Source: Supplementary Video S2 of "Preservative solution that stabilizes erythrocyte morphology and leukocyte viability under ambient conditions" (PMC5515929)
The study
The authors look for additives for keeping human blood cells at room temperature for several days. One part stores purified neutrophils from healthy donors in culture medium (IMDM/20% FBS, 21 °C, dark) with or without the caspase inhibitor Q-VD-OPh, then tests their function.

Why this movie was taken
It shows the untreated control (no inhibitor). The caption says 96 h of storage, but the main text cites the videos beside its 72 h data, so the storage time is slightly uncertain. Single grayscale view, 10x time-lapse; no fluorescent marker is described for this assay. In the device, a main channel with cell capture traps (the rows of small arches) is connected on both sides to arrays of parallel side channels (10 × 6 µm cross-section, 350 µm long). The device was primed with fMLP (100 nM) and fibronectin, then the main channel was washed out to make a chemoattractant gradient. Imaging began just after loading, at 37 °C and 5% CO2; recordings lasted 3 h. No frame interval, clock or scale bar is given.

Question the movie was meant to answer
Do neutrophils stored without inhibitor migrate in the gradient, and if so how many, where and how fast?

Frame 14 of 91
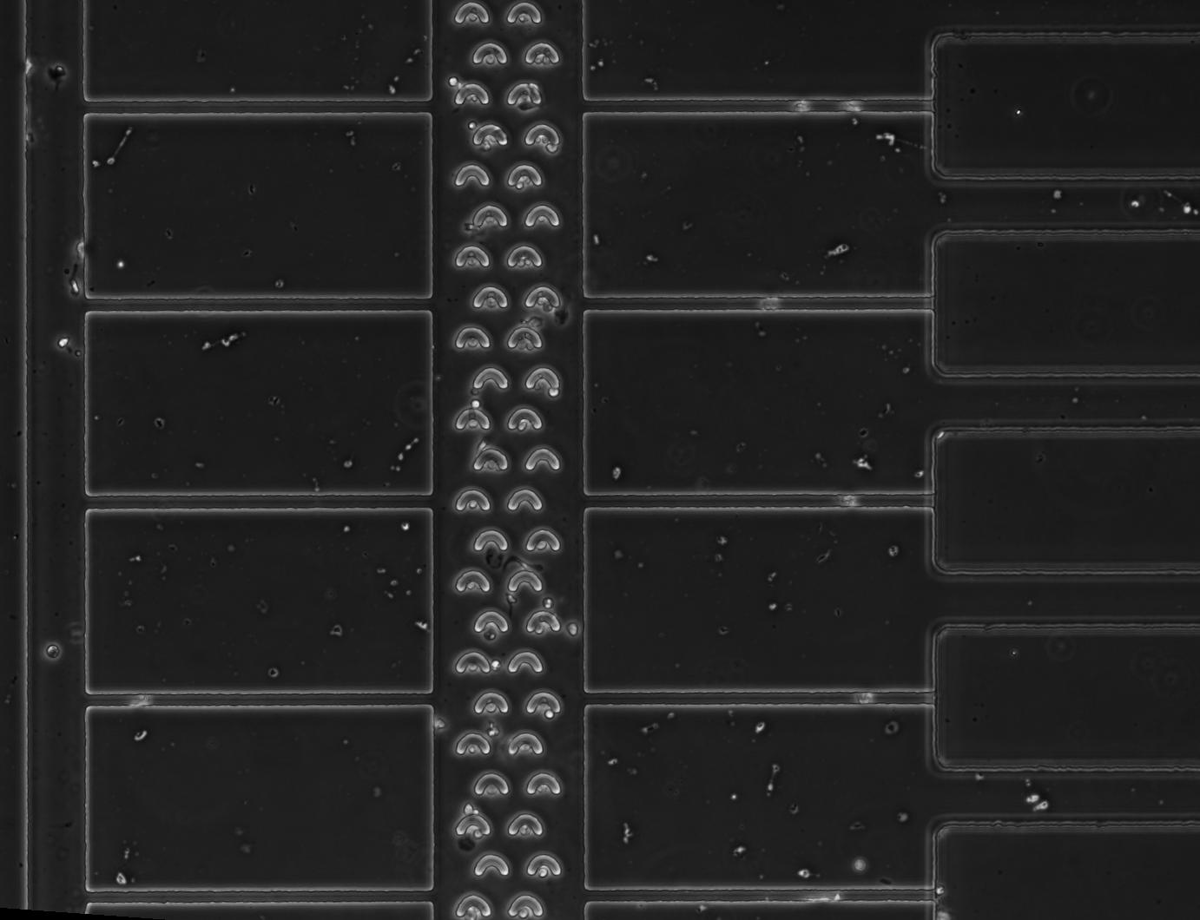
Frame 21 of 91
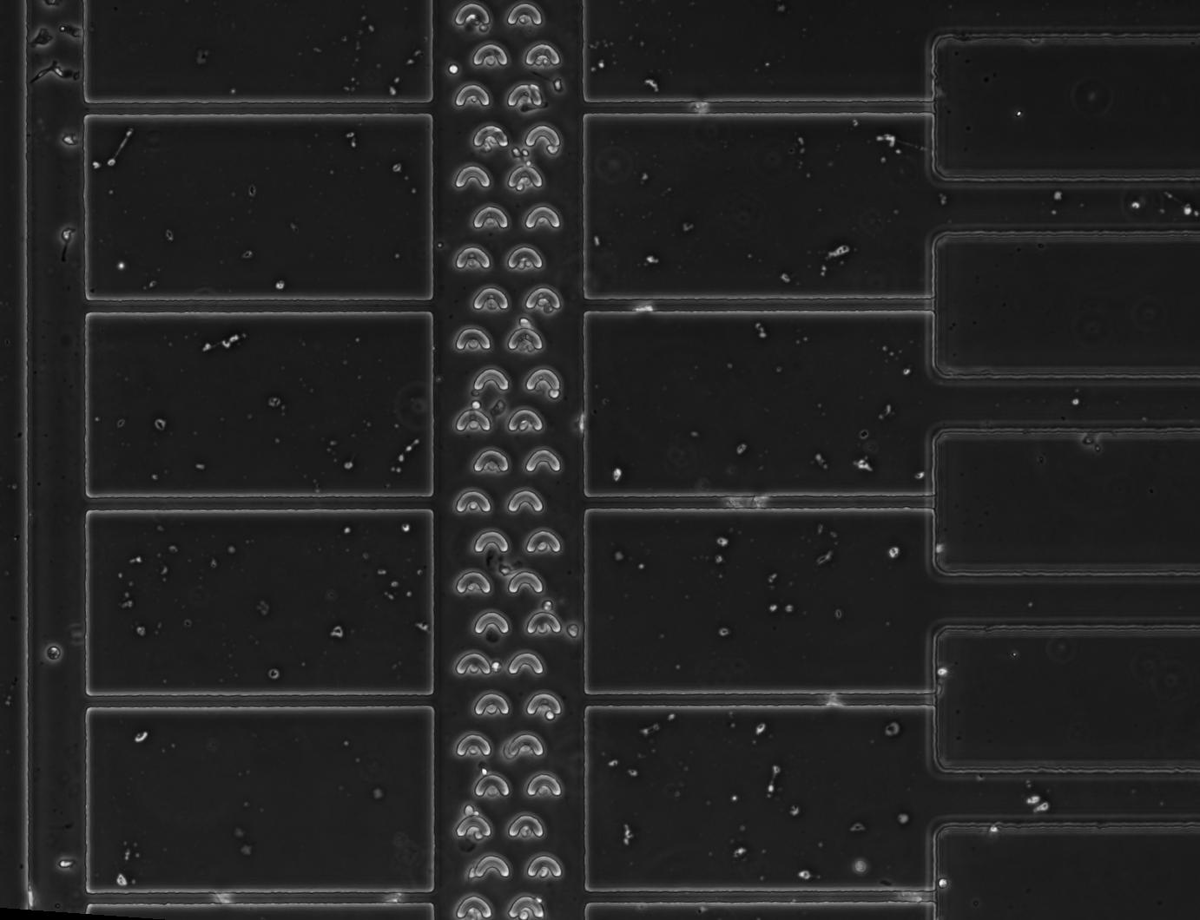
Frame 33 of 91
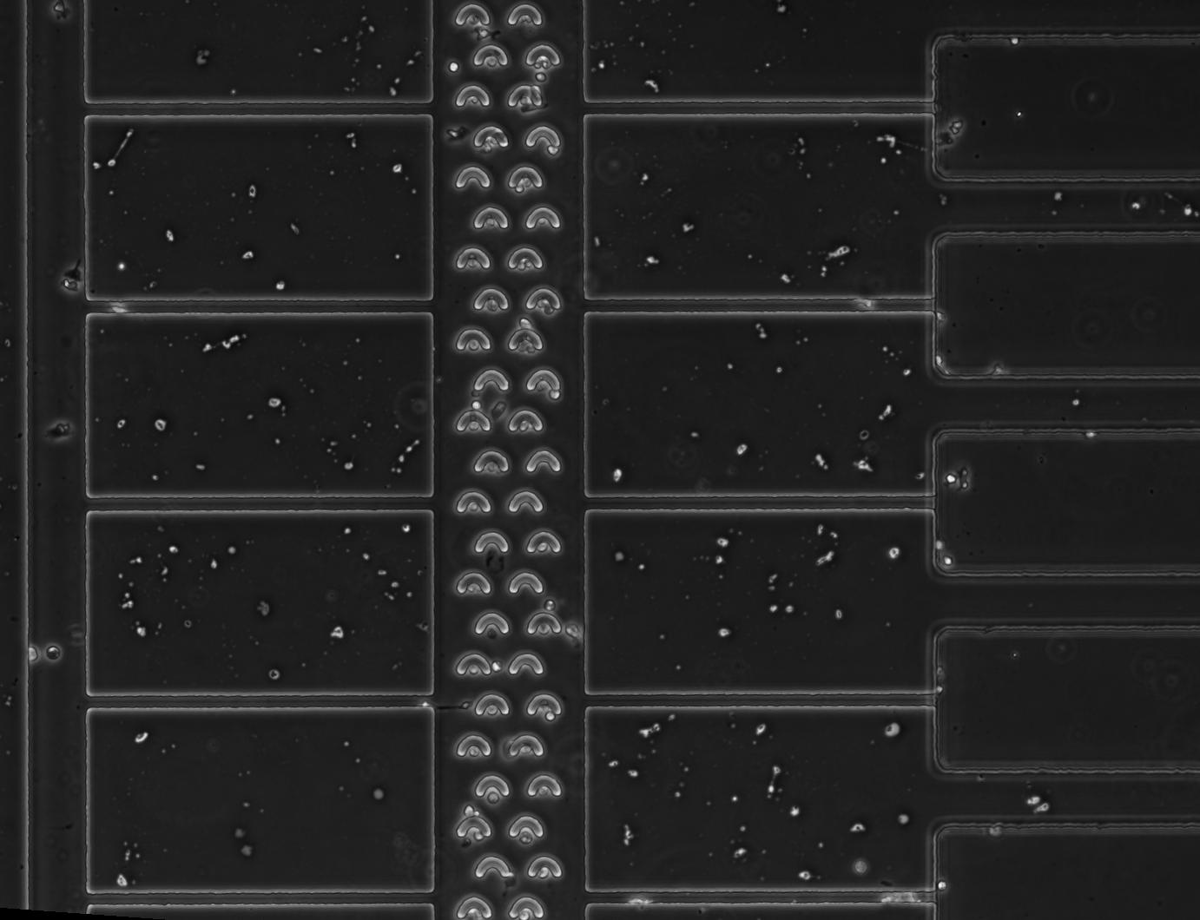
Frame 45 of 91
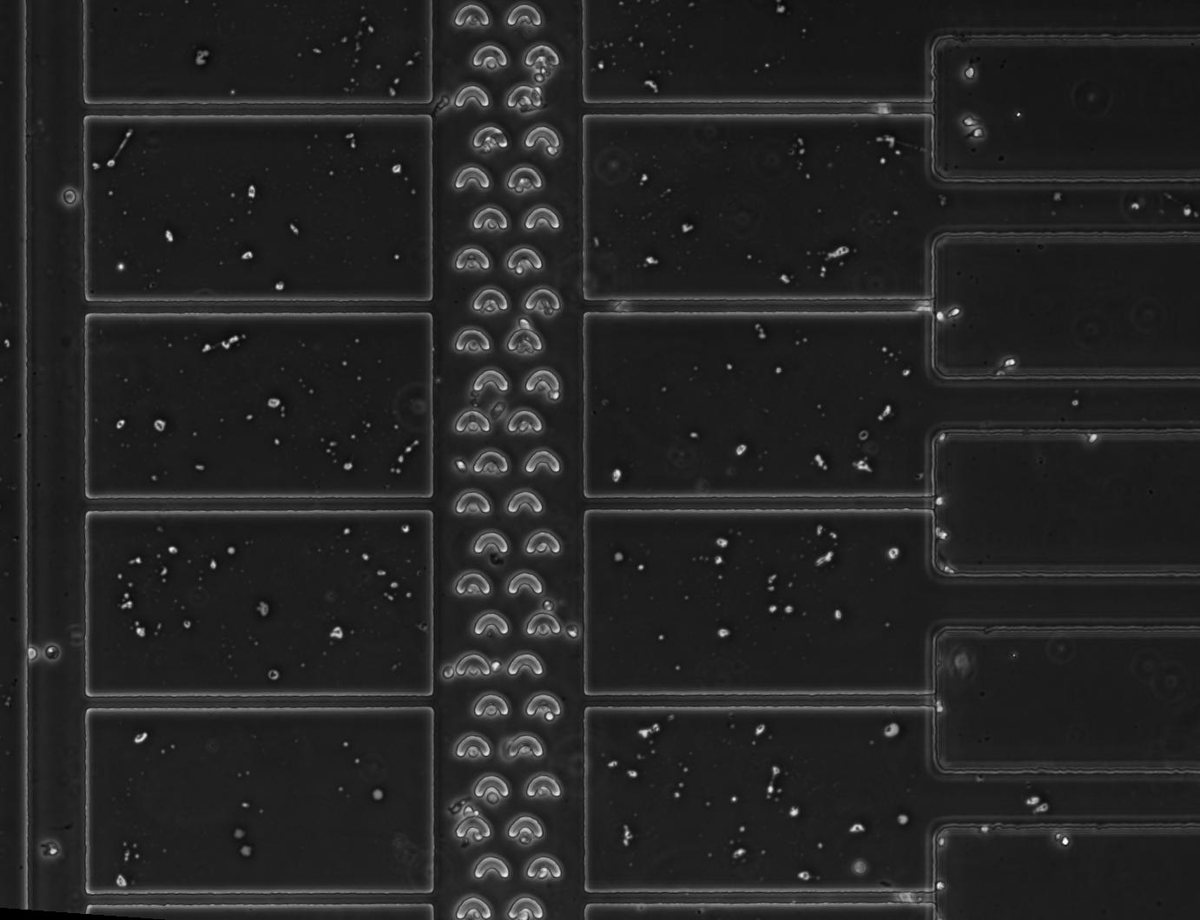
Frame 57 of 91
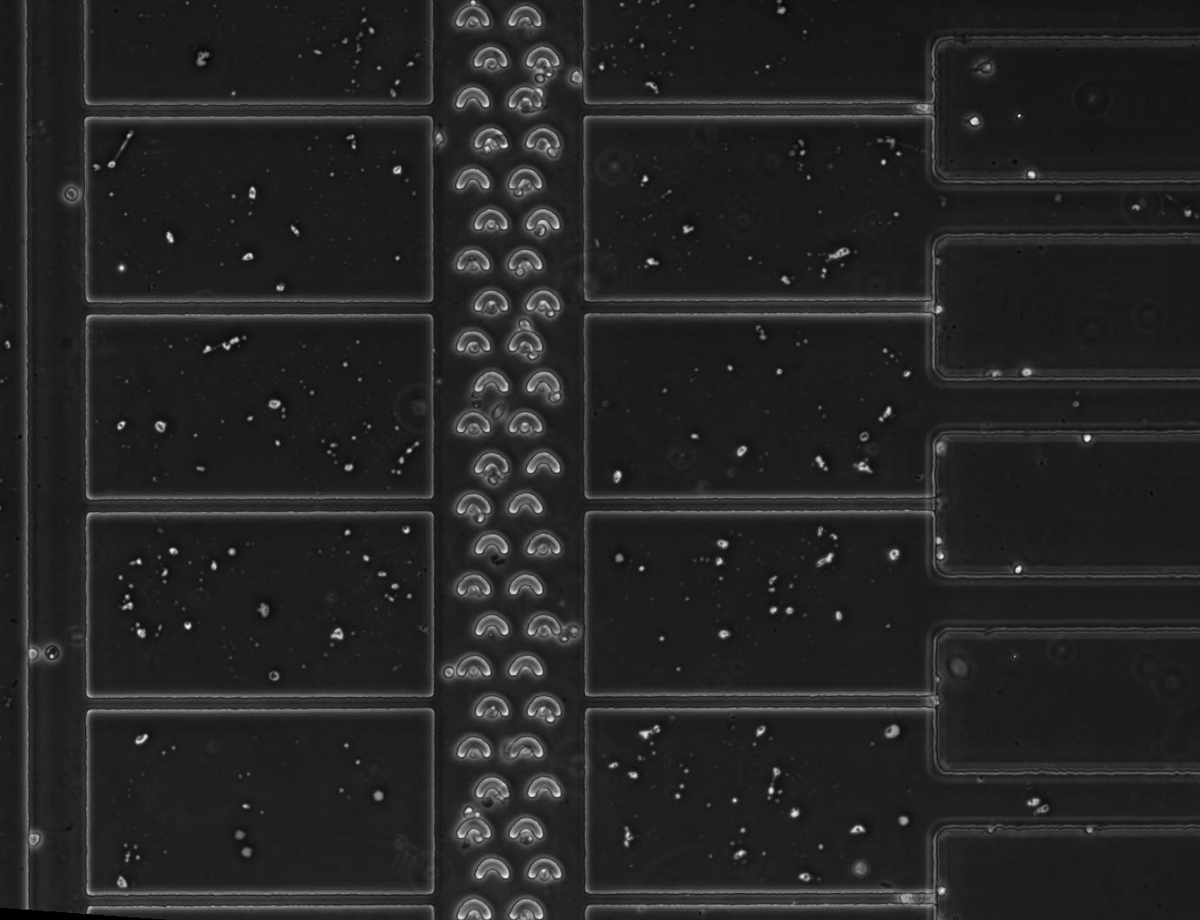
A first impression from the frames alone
After about 35 min every fast full crossing runs the same way across the device: inward on the left, outward on the right. Seen: early cells leave outward on both sides. From about frame 17-21 the left channels carry only inward full crossings, while the right channels carry only outward ones. Small round bodies without visible polarity also pass inward on the left. If fMLP stayed higher in both outer spaces, left cells should not cross inward. Inference: one device-wide left-to-right cue, such as slow flow, a hydraulic pressure difference or a skewed fMLP field, may be added to or replace the two outward gradients. Established: neutrophil-like cells in channels can bias their path by hydraulic pressure or resistance (barotaxis), so flow need not carry the cells passively. Unequal speeds within one channel, cells backing out on the left and slow inward creeping on the right argue against simple passive transport. If real, part of the apparent chemotaxis on the right may not be chemotaxis.

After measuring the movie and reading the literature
Left-side neutrophils switch direction, then head rightward
In the left channels of this device, a few white blood cells first crawl outward and later ones crawl back in, while cells on the right travel outward; an uneven, fading attractant field is the likeliest but untested cause, and slow fluid flow is probably also present in one movie.

The cause could not be tested here: there is no image of fMLP, no beads, and no control device. What follows separates what is seen from what is inferred.

Seen. Neutrophils stored without inhibitor left a central channel through side channels. On the left of S2, 2 of 7 full crossings were outward, both early, and the 5 that began from frame 19 on were all inward. On the right 22 of 22 tracks went outward throughout. Late inward cells used only three of five left channels, two cells entered from the main channel and backed out, and two on the right crept inward. The first reader's statement holds for full crossings, but not for every channel.

The left switch repeats in the one other movie, S1, from treated cells: before frame 25, 7 tracks outward and 4 inward (one a mislink); afterwards 0 outward and 8 inward. It is gradual, not sharp. One cell crawled out to the mouth, turned at frame 24 and crossed back. That looks like active turning, in one cell. S1 right was too crowded to count.

Flow has partial support in S2. Two small round bodies in left channels moved right at about 0.4-0.9 µm/s and slowed together in frames 15-21, and specks drifted along the left outer channel in frames 8-20. They are probably passive, though crawling fragments are not excluded. Three of five inward cells began after the drift was gone. S1 showed no drift, but had few specks. No tracer was found on the right. Late cells speed up on both sides, so speed does not isolate flow. Barotaxis is untested.

Inferred. The premise of equal sources on both sides is doubtful. The supplement names one reservoir; the right has separate chambers where cells gather, the left a plain channel with crawling cells at frame 1 in both movies. If leftover fMLP fades there while the right chambers persist, the left gradient flips. Against this, cells in that channel showed no steady lean to the inner wall, and the device paper could not be opened.

The paper reports percent migrating and pooled speeds, not the reversal or flow. The nearest paper opened, PMC5507070, describes fading reservoir gradients; only the out-then-in order on a second array is left as new. PMC7220926 says such gradients are sensitive to flow. Probably an ordinary effect of device layout.

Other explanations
(a) Left-to-right flow or pressure as main cause (about 25%). For: 2 of 2 multi-frame small bodies in left channels go right at about 0.4-0.9 µm/s and slow over the same frames; specks drift in the outer channel in f8-20 (S2). Against: 3 of 5 inward cells start after f26, when speck drift is no longer seen; no drift detected in S1, though only 0.6-1.7 specks per frame make that a weak negative, with no positive control in S1. Caution: speck drift runs along the outer channel, so it does not measure side-channel flow; no tracer exists in left channels after f27 or in right channels at any time. My estimates: about 0.04 Pa driving pressure; Péclet about 0.3-0.4 (assumed D about 400 µm²/s), so flow could tilt the fMLP field. Barotaxis is untested.

(b) Signals such as LTB4 from cells in the main channel (about 10%). It predicts inward movement on the left; right cells leaving outward would need fMLP to outweigh it. Untested.

(c) Undirected migration or chance (about 8%). For: 7 left cells in S2. Against: same order in S1.

(d) Drift, splice or tracking artefact (about 2%). Displacements are hundreds of px against about 9 px drift.

(e) The small bodies are crawling fragments, not passive: not excluded. Against: round, midline, slowing together.

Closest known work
Nearest opened: PMC5507070 (passages). Same: fMLP reservoirs primed then washed, a gradient that fades, recruitment levelling off at about 90 min. Differs: no second array and no reversal. Left as new: only the order out-then-in on the weaker side of a two-sided device.

PMC7220926 (opened, passages): beads and red cells as flow tracers in neutrophil channels; says gradients there are sensitive to sustained flow; mentions barotaxis. Differs: flow made by cells, branch choice.

PMC6422936 (opened, passages): two opposed reservoirs, central loading, modelled gradients stable for hours. Differs: sources on both sides, dHL-60 cells.

PMC8653704 (opened, passages): review of forward and reverse migration; no match in what was read.

PMC8595366, PMC5789854: abstract openings only. Device paper (Boneschansker 2014, PMC4155519): could not be opened.

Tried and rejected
Drift or splicing: too small. Late speed-up of left cells as a flow sign: rejected, right cells speed up too. Automatic S1 right tracks: rejected, many false leftward links. Fast rightward body in S1 ch1 f8-11: a mislink between cells. Passive tracers on the right of S2: none tracked, by a search that did find the left ones. Lateral position of cells in the left outer channel: no clear lean. Main-channel specks: too few. S1 Fisher test on 6/0 v 0/8: dropped, as it omitted contrary tracks. Searches for the device and barotaxis: no direct match.

